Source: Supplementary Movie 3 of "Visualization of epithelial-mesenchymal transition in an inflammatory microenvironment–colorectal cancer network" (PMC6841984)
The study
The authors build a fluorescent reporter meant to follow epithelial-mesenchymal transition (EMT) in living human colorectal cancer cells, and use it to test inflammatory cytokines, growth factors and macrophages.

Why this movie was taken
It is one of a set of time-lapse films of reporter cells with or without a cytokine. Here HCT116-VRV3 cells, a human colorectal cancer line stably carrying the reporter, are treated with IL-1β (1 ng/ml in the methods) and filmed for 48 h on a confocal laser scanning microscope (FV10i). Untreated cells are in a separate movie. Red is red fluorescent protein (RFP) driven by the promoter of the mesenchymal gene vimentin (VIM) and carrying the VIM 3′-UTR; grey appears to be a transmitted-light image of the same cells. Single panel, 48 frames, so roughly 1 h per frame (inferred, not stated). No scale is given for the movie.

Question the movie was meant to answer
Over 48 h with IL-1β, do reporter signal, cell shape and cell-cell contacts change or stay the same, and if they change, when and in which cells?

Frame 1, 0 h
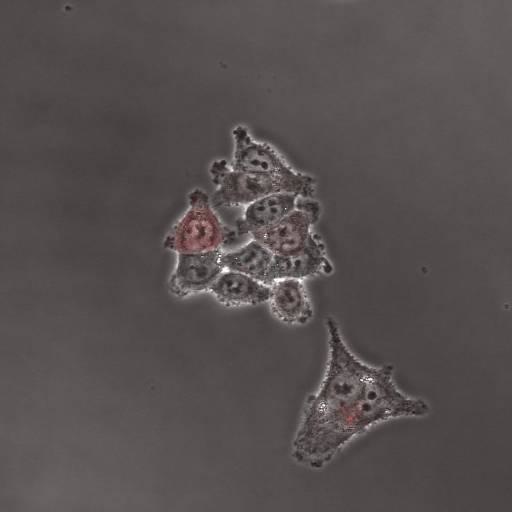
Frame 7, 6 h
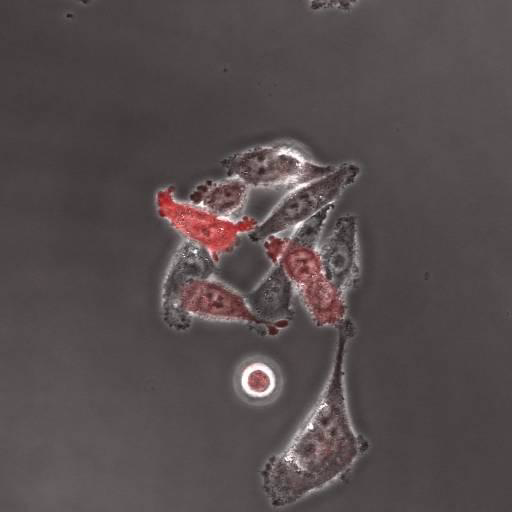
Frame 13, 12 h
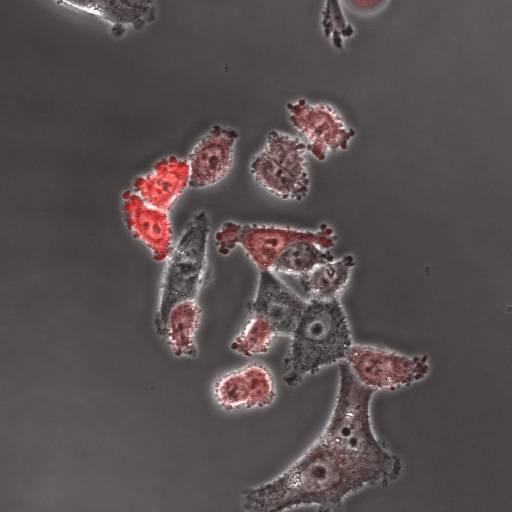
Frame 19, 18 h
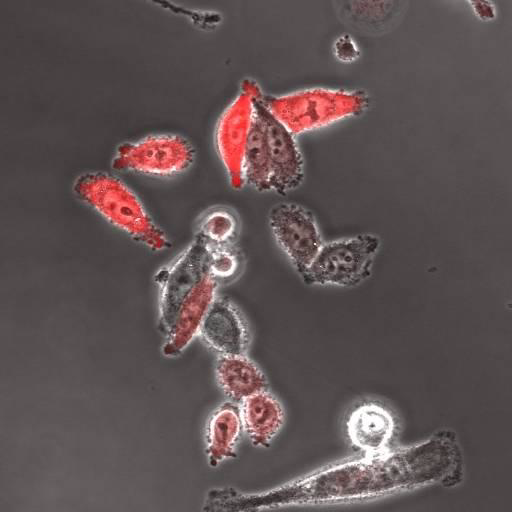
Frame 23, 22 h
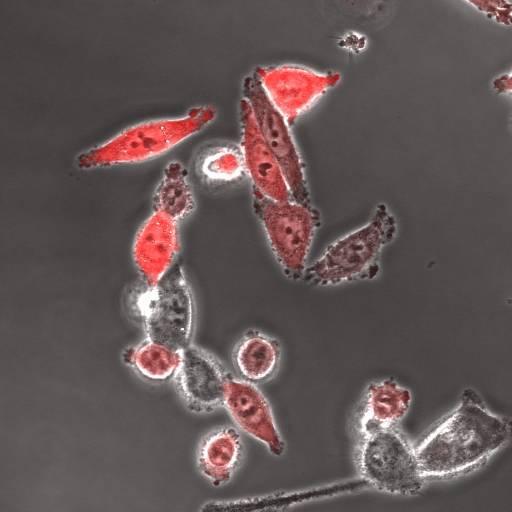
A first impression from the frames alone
Maximum elongation repeatedly comes just before mitotic rounding, whatever the VIM-reporter level. Seen: at least six cells, bright and faint, are at or near their longest in the last hour or two before they become spheres or divide. Newborn daughters are short and knobby and lengthen again later. The notes treat each spindle as reversible, but the repeated order suggests part of the 'mesenchymal' shape is a late-interphase phase of the cell cycle. Inference: under IL-1β, loosened contacts may allow each cell to stretch progressively until rounding resets it. This would explain why shape and reporter are only loosely linked, and it means spindle counts partly measure cell-cycle age. Selection is a concern: frequent division makes many spindles precede a mitosis by chance, and the non-dividing bright cell and the giant cells elongate too.

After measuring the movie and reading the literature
Cancer cells are often longest just before dividing
In one film of cytokine-treated colon cancer cells, 15 of 22 tracked cells were at their longest in the last two hours or so before rounding up, so counting spindle-shaped cells partly counts how close cells are to dividing, although many spindles also shorten and re-form earlier.

Three tests the claim needs could not be made: no cell-cycle marker exists, the measuring was not blinded, and no untreated field matches the treated ones in density. What follows concerns timing relative to rounding, in HCT116 cells only.

I tracked 25 cells in the IL-1β movie to rounding, marking the long axis and checking the marks on the images. Mean length climbs from about 65 px nine to ten hours before rounding to 108 px in the last frame. The maximum falls in the last two frames in 15 of 22 cells, where random timing predicts six. Newborn daughters are short, which could create this trivially, but dropping the first seven hours of life leaves 9 of 11 against 3.3 expected. In two isolated cells area roughly doubled while aspect ratio rose 2.2 to 2.9 fold, so those two stretched and did not merely grow; the rest have length only. Reporter level did not clearly predict length.

Counts also speak against a strict rule. Of eight cells followed from near birth, four were long in mid-interphase and then collapsed within an hour without rounding; two of these peaked five to six hours early. In hand-scored snapshots 8 of 17 long cells rounded within about three hours, against 4 of 52 shorter ones. Length therefore carries information about coming division, but 9 of 17 spindles were not about to divide.

The order recurs under TNF-α in 8 of 10 tracks, or 8 of 11 if a cell that rounded and respread is counted; one cell stretched from 82 to 253 px before it most likely became a dividing sphere. Untreated cells show it in 7 of 7 short windows, mostly at 53-94 px, but those measurements are rough. The timing is thus not caused by IL-1β. My inference is that the cytokine, or open space, changes how far a cell can stretch, and time since division how far it has got.

The source paper calls spindle shape time-dependent and tied to the reporter, and shows stills; I found no mention of mitosis or the cell cycle. The nearest paper opened shows adhesion rising into S phase and falling in G2. Eight searches found no paper timing cytokine-induced spindle length within the cycle, which is not exhaustive, and growth and spreading through interphase is ordinary biology. A FUCCI line with blinded aspect ratio aligned to mitosis, in sparse treated and untreated cultures, would settle it.

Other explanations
1. Chance, because mitosis is frequent. For: shortest cycles only about 9-11 h. Against: shuffled and circular-shift nulls, reverse count 8/17 vs 4/52. About 3%.
2. Simple growth. For: area about doubles in D1 and E5. Against: aspect ratio rises 2.2-2.9 fold in those two; all other cells have length only, so growth is not excluded for them. About 15% as the whole story.
3. Longer cytokine exposure. Against: daughters born near f11 and f24 both start at about 43-60 px. About 5%.
4. Crowding or open space. For: packed untreated cells stretch less. Could explain amplitude and the mid-life collapses, not timing. Not excluded as a modifier.
5. Rounding is detachment or death. Against: A1, D1, D2, E5 and most tracked spheres give two daughters. For: a grey sphere persists from f26, and TNF-α cell c respreads. Minor.
6. Observer bias: tracks were chosen and measured knowing the claim, favouring isolated cells. Reduced by overlays and masks, not removed. About 5% that it creates the effect.

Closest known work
Nearest opened: PMC6122981 (passages). In HeLa and U2OS, adhesion-complex area rises G1 to S and falls in G2, hours before mitosis. Same: adhesion and actin follow the cell cycle before rounding. Differs: no EMT or elongation series in the passages read; its G2 adhesion loss would not by itself predict maximal length just before rounding. Left as new: timing of cytokine-induced spindle length relative to mitosis.
PMC7619237 (passages): cultured endothelial cells round fully at mitosis whatever their interphase shape; elongated tip cells in vivo often do not. Differs: does not, in the passages read, time elongation within the cycle or treat cytokine EMT.
PMC7539203 (passages): EMT strengthens mitotic rounding in breast cells; mechanics, not shape timing.
PMC3576347, PMC5661774 (abstract openings only): TNF-α makes HCT116 spindle-like; no lineage timing in the openings.
PMC4872764 (abstract opening only): cells typically round fully to divide on 2D, less so in 3D.

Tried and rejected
Automatic shape measurement: masks merged neighbours in most frames, so only D1 and E5 gave usable series. "Every spindle goes straight into mitosis": rejected by A2, F, G, H and by 9 of 17 long cells in snapshots. Timing specific to IL-1β: rejected by TNF-α and, weakly, untreated. Dependence on reporter level: none clear, p=0.58 and 0.075. RKO not scored. Not possible here: cell-cycle marker, blinded scoring, density-matched control.

